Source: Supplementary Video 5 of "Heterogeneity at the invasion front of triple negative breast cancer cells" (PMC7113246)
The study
The authors grow triple negative breast cancer cells, from cell lines or patient-derived xenografts (PDX), as a tumour mass ("tumoroid") in a fluidic device. They follow the cells' behaviour in the surrounding collagen gel and compare gene expression between cells that have invaded the gel and those that have not.

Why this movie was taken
It is part of the basic description of how different samples behave in the device. The sample is PDX1 (9040), human primary tumour tissue passaged in mice, dissociated and depleted of mouse cells. For PDXs, 1 million cells were injected into one fluidic channel set in collagen; growth medium was perfused through an adjacent channel. Single panel, unlabelled greyscale transmitted-light (phase) images with no fluorescent marker; the long band is the cell-filled channel, with collagen gel on both sides. There are 27 frames, taken on days 0-1, 3, 5-7, 9, 11-15, 18-22 and 25-34, so intervals are uneven and the field may shift between frames. No scale bar or printed clock.

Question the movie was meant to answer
How do the tumoroid, its borders and the surrounding gel change over about five weeks, and do cells enter the gel, when, where and in what form?

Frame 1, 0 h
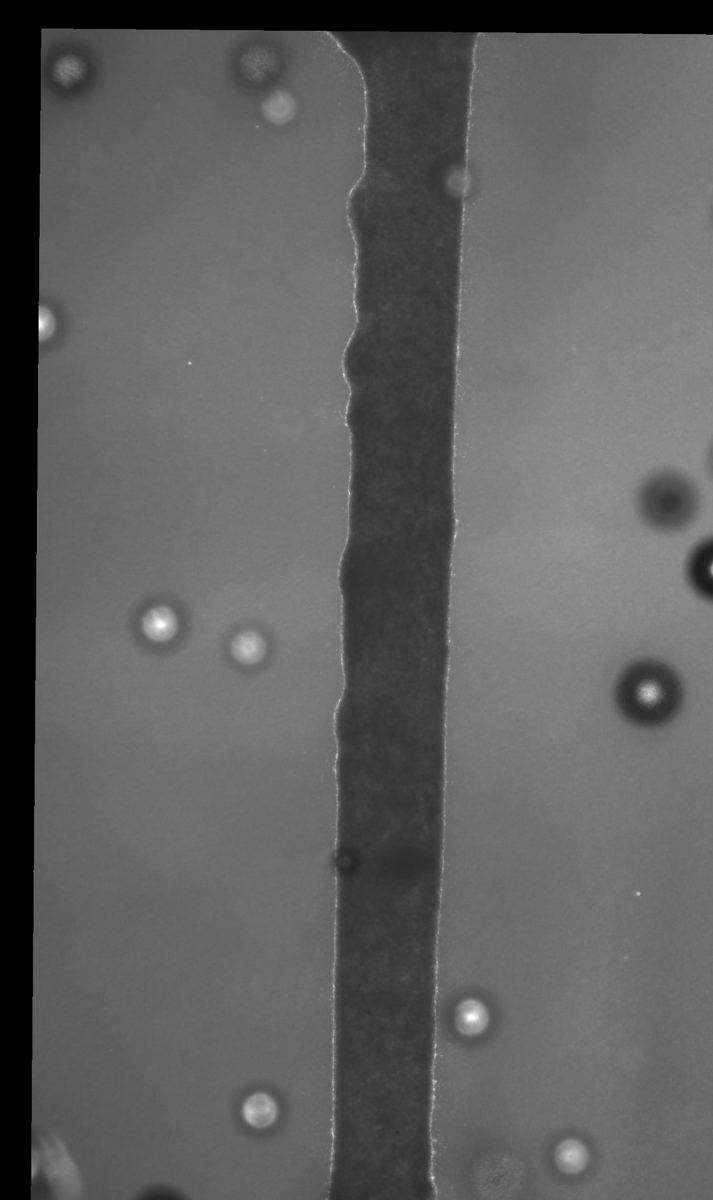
A human triple negative breast tumour, passaged in mice and then dissociated, is being rebuilt here as a tissue-like mass. About a million cells were injected into a channel cast in collagen, and they fill it so densely that little light passes through and single cells cannot be resolved. The surrounding collagen stands in for stromal matrix. Oxygen and nutrients must diffuse through it from a perfused neighbouring channel, which I cannot identify in this view, so cells at the border are probably better supplied than those in the core.

In other carcinomas, freshly packed cells first re-form adhesions and compact. Cells at the edge may then grip collagen through integrins, pull on it, degrade it with proteases, and enter singly or as cohesive strands. The experiment asks which of these this patient's cells do over five weeks.

At the start, the mass is confined: both borders are sharp and continuous, and no strand or cluster extends into the gel. The scalloping along one border most likely reflects the cast wall, since cells have had little time to push outward. Fine specks along the edges could be loose cells or debris. The round bodies scattered in the gel, probably bubbles, should not be read as invaded colonies.

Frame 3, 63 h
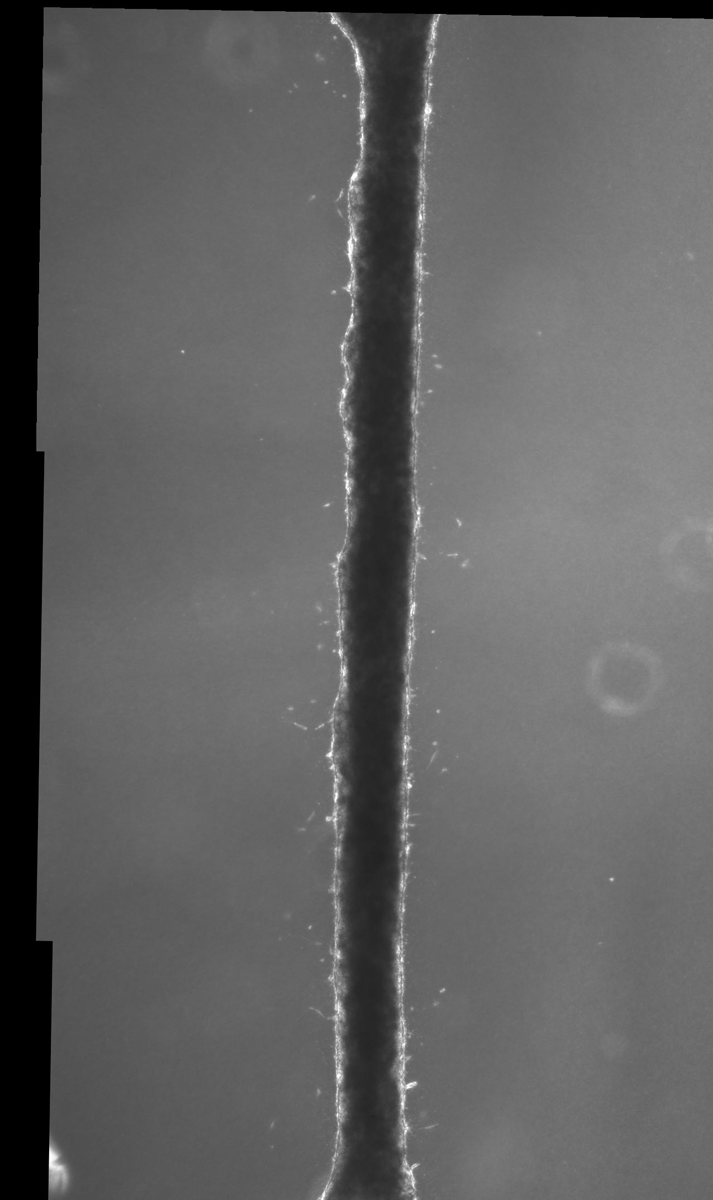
The mass has compacted and its edge cells have begun to invade, in that order. In the first day it narrowed by roughly a sixth to a fifth, with smooth borders and no clear cell in the gel. By 63 h the two gel walls lie about a third closer together than at the start, and the dense core has shrunk to about half its width, leaving a thin, translucent, ragged rim on both sides. Cells in the core are probably re-forming adhesions and contracting through actomyosin. Fixed marks in the gel, one to two and a half channel widths away on both sides, also shift slightly toward the mass, so the collagen itself is being drawn in. That favours traction, although gel swelling or cell loss could contribute.

From both borders, short processes and separate, slender cells now enter the gel, many pointing away from the mass. This is early single-cell invasion, probably mesenchymal crawling along collagen fibres; no broad cohesive strand is visible. Without a label, a few surviving mouse fibroblasts cannot be excluded. Most of the round bodies vanished within the first day, supporting the bubble reading.

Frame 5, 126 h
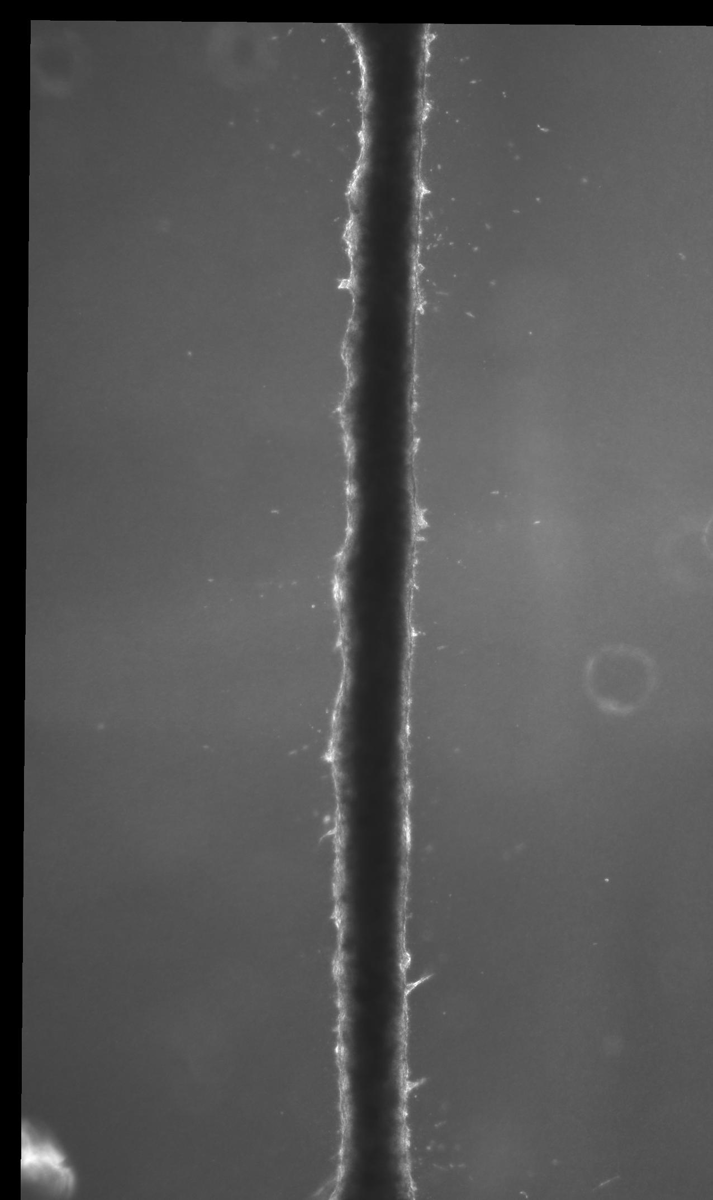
Invasion has shifted from cells leaving the border to cells dispersing through the gel, while compaction has nearly stopped. Small separate cells now lie up to about two channel widths from the mass, most densely beside one upper stretch, where at 63 h few had gone beyond the edge. Their scatter, without connecting strands, fits single-cell migration, though cells cannot be tracked individually across such long intervals.

Invasion is patchy: along the lower part of the opposite border, many slender cells near the wall at 63 h are gone by 126 h, without an equal number appearing farther out. They may have moved out of focus, returned or died.

The gel walls have barely moved since 63 h, suggesting that cell tension and matrix resistance are near balance, while the dense core thins slightly more. Border cells also form a few pointed, anchored outgrowths. One near the lower end was a small spike at 63 h, lengthened by 94 h and persists; another appeared nearby by 126 h. These could be early collective strands or just long protrusions of a few cells.

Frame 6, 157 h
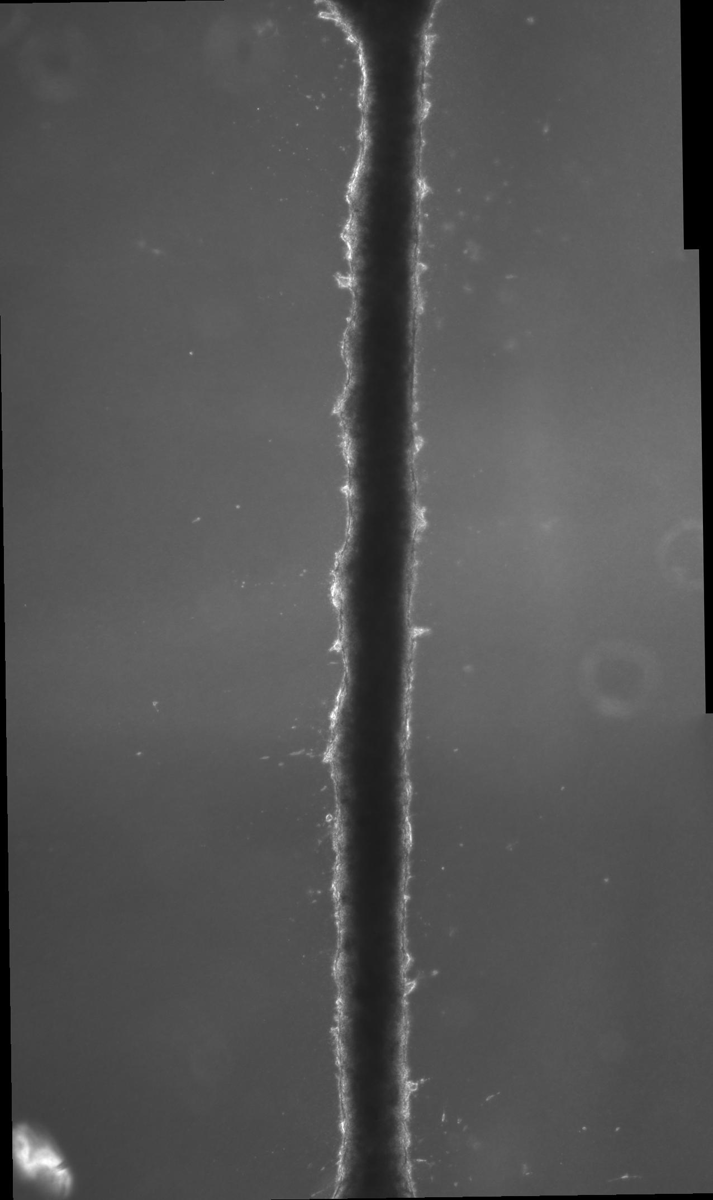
The tumour mass is holding its shape over this short step, about one day by the imaging schedule, while a new exit point opens. Both gel walls and the dense core keep nearly the same width, supporting the idea that cell tension and matrix resistance are balanced. Beside the lower-middle part of one border, where only two or three cells lay at 126 h, a short row of slender cells now points straight out of one small cluster, the start of a local route into the gel.

Elsewhere, border cells rework the edge. Several small, blunt clusters stay anchored at the same sites, including a squarish one on the upper border, and a midway projection on the opposite border has lengthened slightly. Such persistence suggests footholds in the collagen, possibly held by integrin adhesions, but none has become a long strand. The longer of the two lower outgrowths has shortened to a stub, with a small body near its former tip. Its cells may have retracted, or a leading cell may have detached, so it was not a stable collective strand.

Beside the upper stretch, fewer cells are sharp and many look blurred, some farther out. Since focus may have shifted, this does not show that they died or left.

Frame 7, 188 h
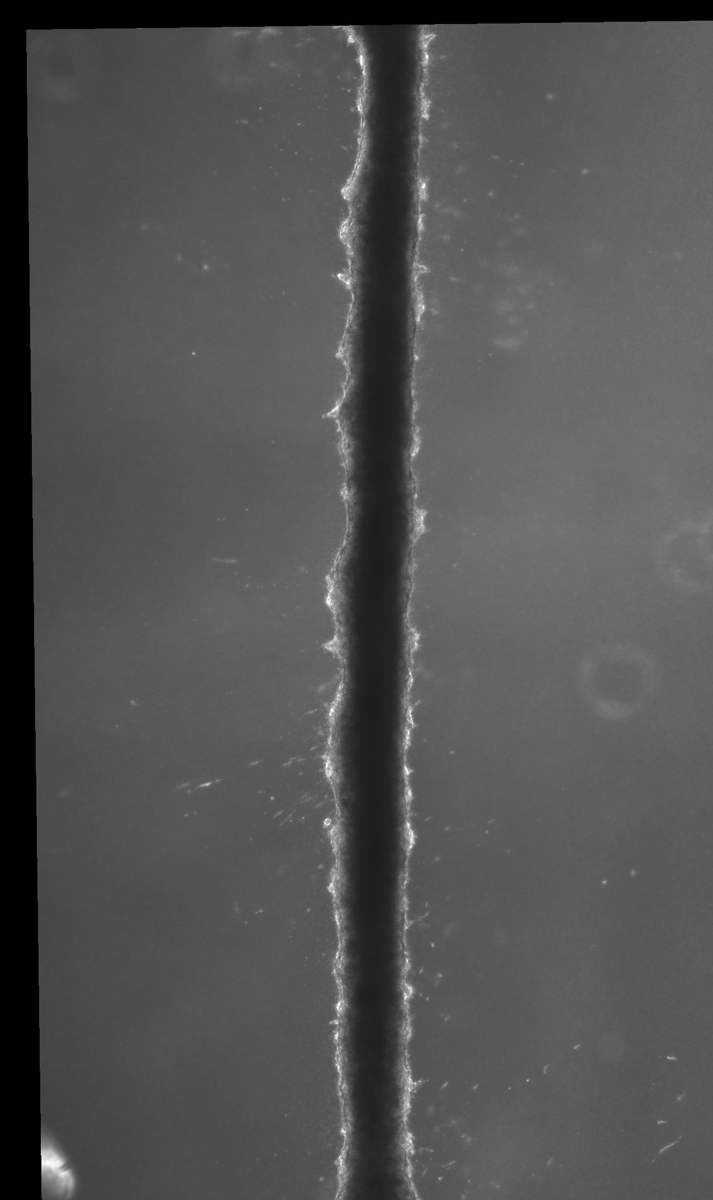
Cells are dispersing through the gel at several sites while the tumour mass stays almost the same width. This step covers about two days, so it need not mean that migration has sped up. Beside the lower-middle part of one border, the short row of cells at 157 h has become a larger, fan-like scatter, with slender cells about two channel widths out. On the opposite side near the lower end, elongated cells now lie more than three channel widths away, and beside its upper stretch a blurred, out-of-focus group has gathered about one to one and a half channel widths from the wall.

Many of the sharp cells point away from the mass and have gaps between them, which fits mesenchymal single-cell migration, probably guided by collagen fibres that earlier traction aligned. Cells may be following the same tracks, but division in the gel or a focus change could add to the count.

The border outgrowths turn over rather than lengthening steadily. One on the upper border sharpens into a longer spike, while the squarish cluster narrows and the midway projection opposite shortens. So the footholds noted at 157 h are less stable than they seemed, and none has become a cohesive strand.

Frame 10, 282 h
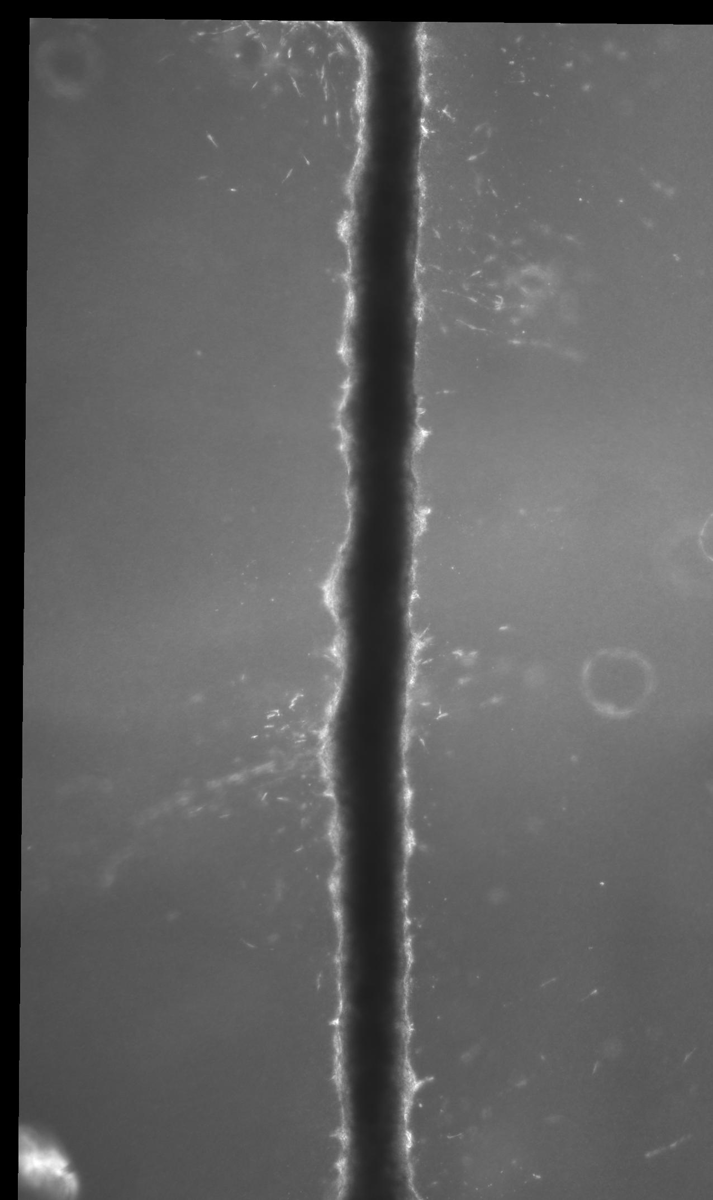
Invasion is concentrating at a few hotspots, and at one of them dispersed cells are lining up along a shared route. In the fan beside the lower-middle border, a trail of separate clumps already reached nearly three channel widths out at 220 h. Its tip has hardly advanced since, but the wide gaps still present at 251 h have partly filled, so elongated bodies now follow one another in a curved file. More short, slender cells lie around its base, suggesting continued recruitment, though division could contribute.

Leading cells may have opened and aligned the collagen by traction and proteolysis, making a track that others follow. Separate bodies can still be made out, and the file lies out of focus, so blur may hide remaining gaps; this looks like a loose stream of individuals rather than a cohesive strand.

Cells also accumulate at the upper end of this border and beside the upper stretch opposite, where some form radial rows, while long stretches of edge release few. The border spikes keep growing and shrinking, and the mass keeps nearly the same width.

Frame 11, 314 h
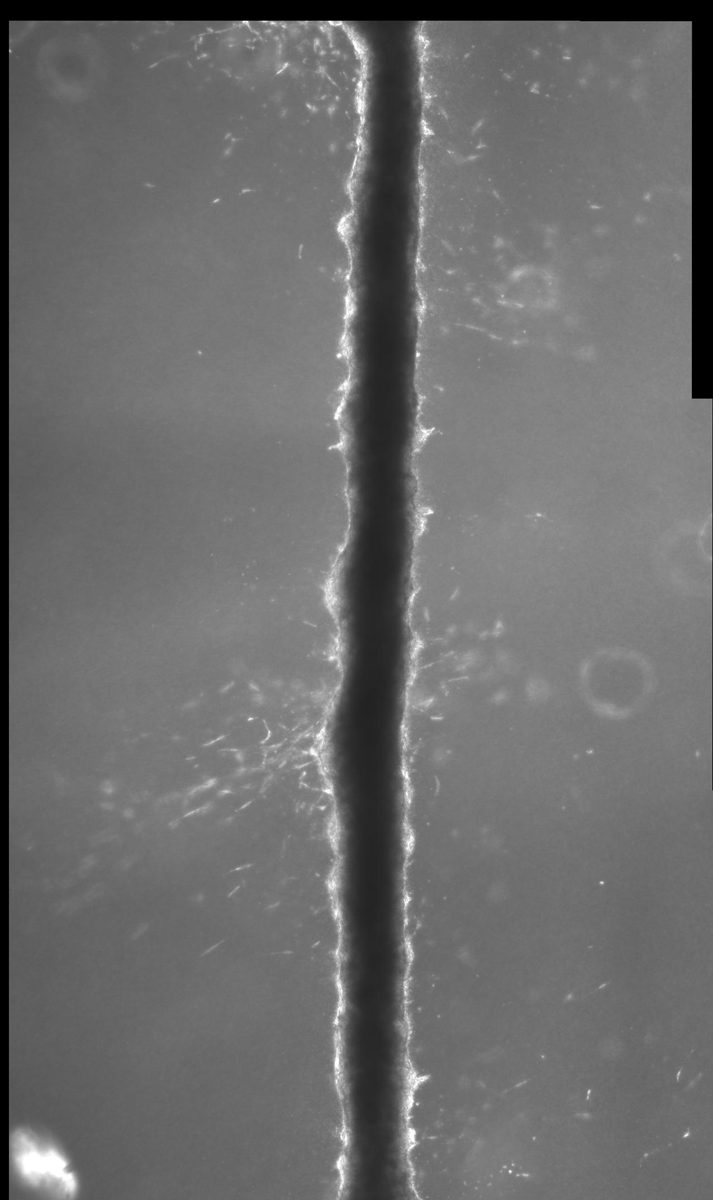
The hotspots are filling with cells while the tumour mass holds its width. At the lower-middle fan, many more slender cells now crowd the border and radiate out along nearly parallel paths, reaching about three channel widths or more. The file seen at 282 h resolves further into separate elongated cells with gaps, confirming a loose stream of individuals.

This fits repeated recruitment along shared routes, perhaps collagen opened and aligned by earlier cells, although division could contribute and sharper focus exaggerates the increase over a step of only a day. Shared tracks are not the only explanation: fibrosarcoma cells leaving spheroids in collagen mostly took their own paths, and later cells were no straighter than the first (PMC8956187). Cells also become denser at the upper end of this border, and a smaller group grows opposite the fan. Beside the upper stretch, a row of cells keeps nearly the same course and length, suggesting a lasting track with little net advance.

Along the quiet edge, border cells sharpen a few short spikes, but none becomes a long strand.

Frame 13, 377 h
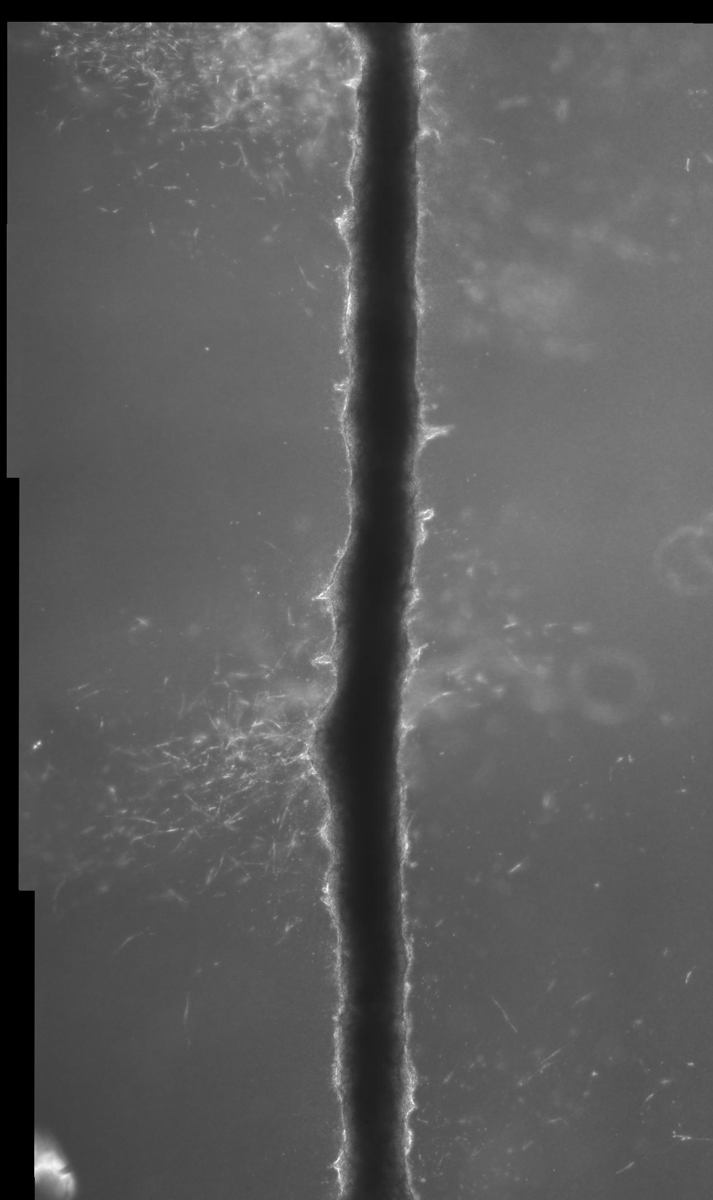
Invasion is expanding at the established hotspots, while the mass keeps nearly the same width. At the upper end of one border, a modest patch of cells thickened by 345 h and is now a dense crowd of slender cells reaching about four to five channel widths out. The jump looks abrupt partly because about three days separate these last two images. The lower-middle fan mostly fills in: its outer limit advances little, but far more cells occupy it and many now cross one another, so they are less confined to parallel paths than at 314 h. Opposite it, cells spread farther from the wall.

Such growth from the same sites fits continued recruitment into collagen already loosened by earlier cells, with division probably adding to it; neither can be separated here.

One spike on the upper-middle opposite border lengthens steadily to about half a channel width, so this outgrowth is more persistent than most, possibly a small collective strand. The lower one shrinks back. Beside the upper stretch, cells are out of focus, so the track I called lasting can no longer be followed.

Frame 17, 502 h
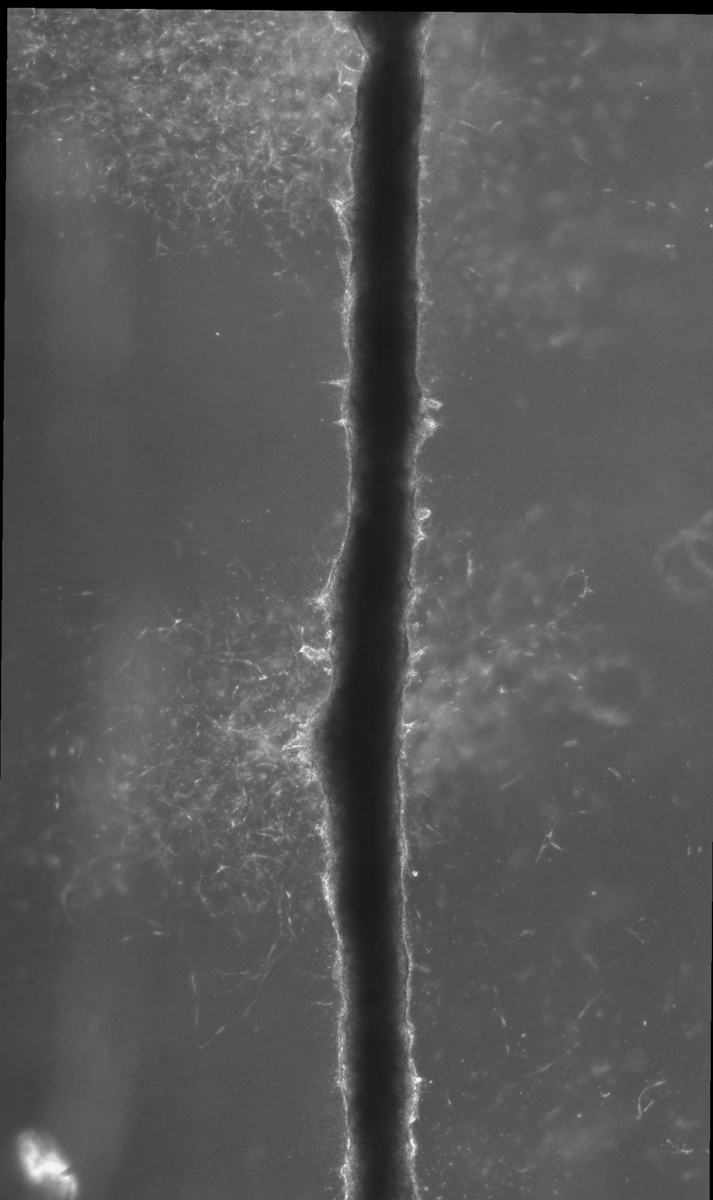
The invaded gel is becoming populated tissue at the hotspots, which now spread sideways along the border as well as outward, while the mass thickens only slightly. The upper crowd extends roughly twice as far along the wall and reaches the edge of view, its cells short, intermingled and pointing many ways. The lower-middle fan broadens, and the group opposite thickens from 439 h, sending slender cells two to three channel widths out. Loss of radial order suggests cells are wandering and probably dividing in collagen they have already remodelled, besides being recruited from the mass.

Not every invader keeps moving. Below the fan, one slender cell stays almost in place throughout, and elongated cells nearby come to form a longer, loose row. The stationary cell may be anchored or quiescent, although replacement along the same track is possible.

The upper-middle spike shortens to a blunt stub, and a second stub appears beside it from 439 h. The site remains a foothold, but cells there are not extending a strand.

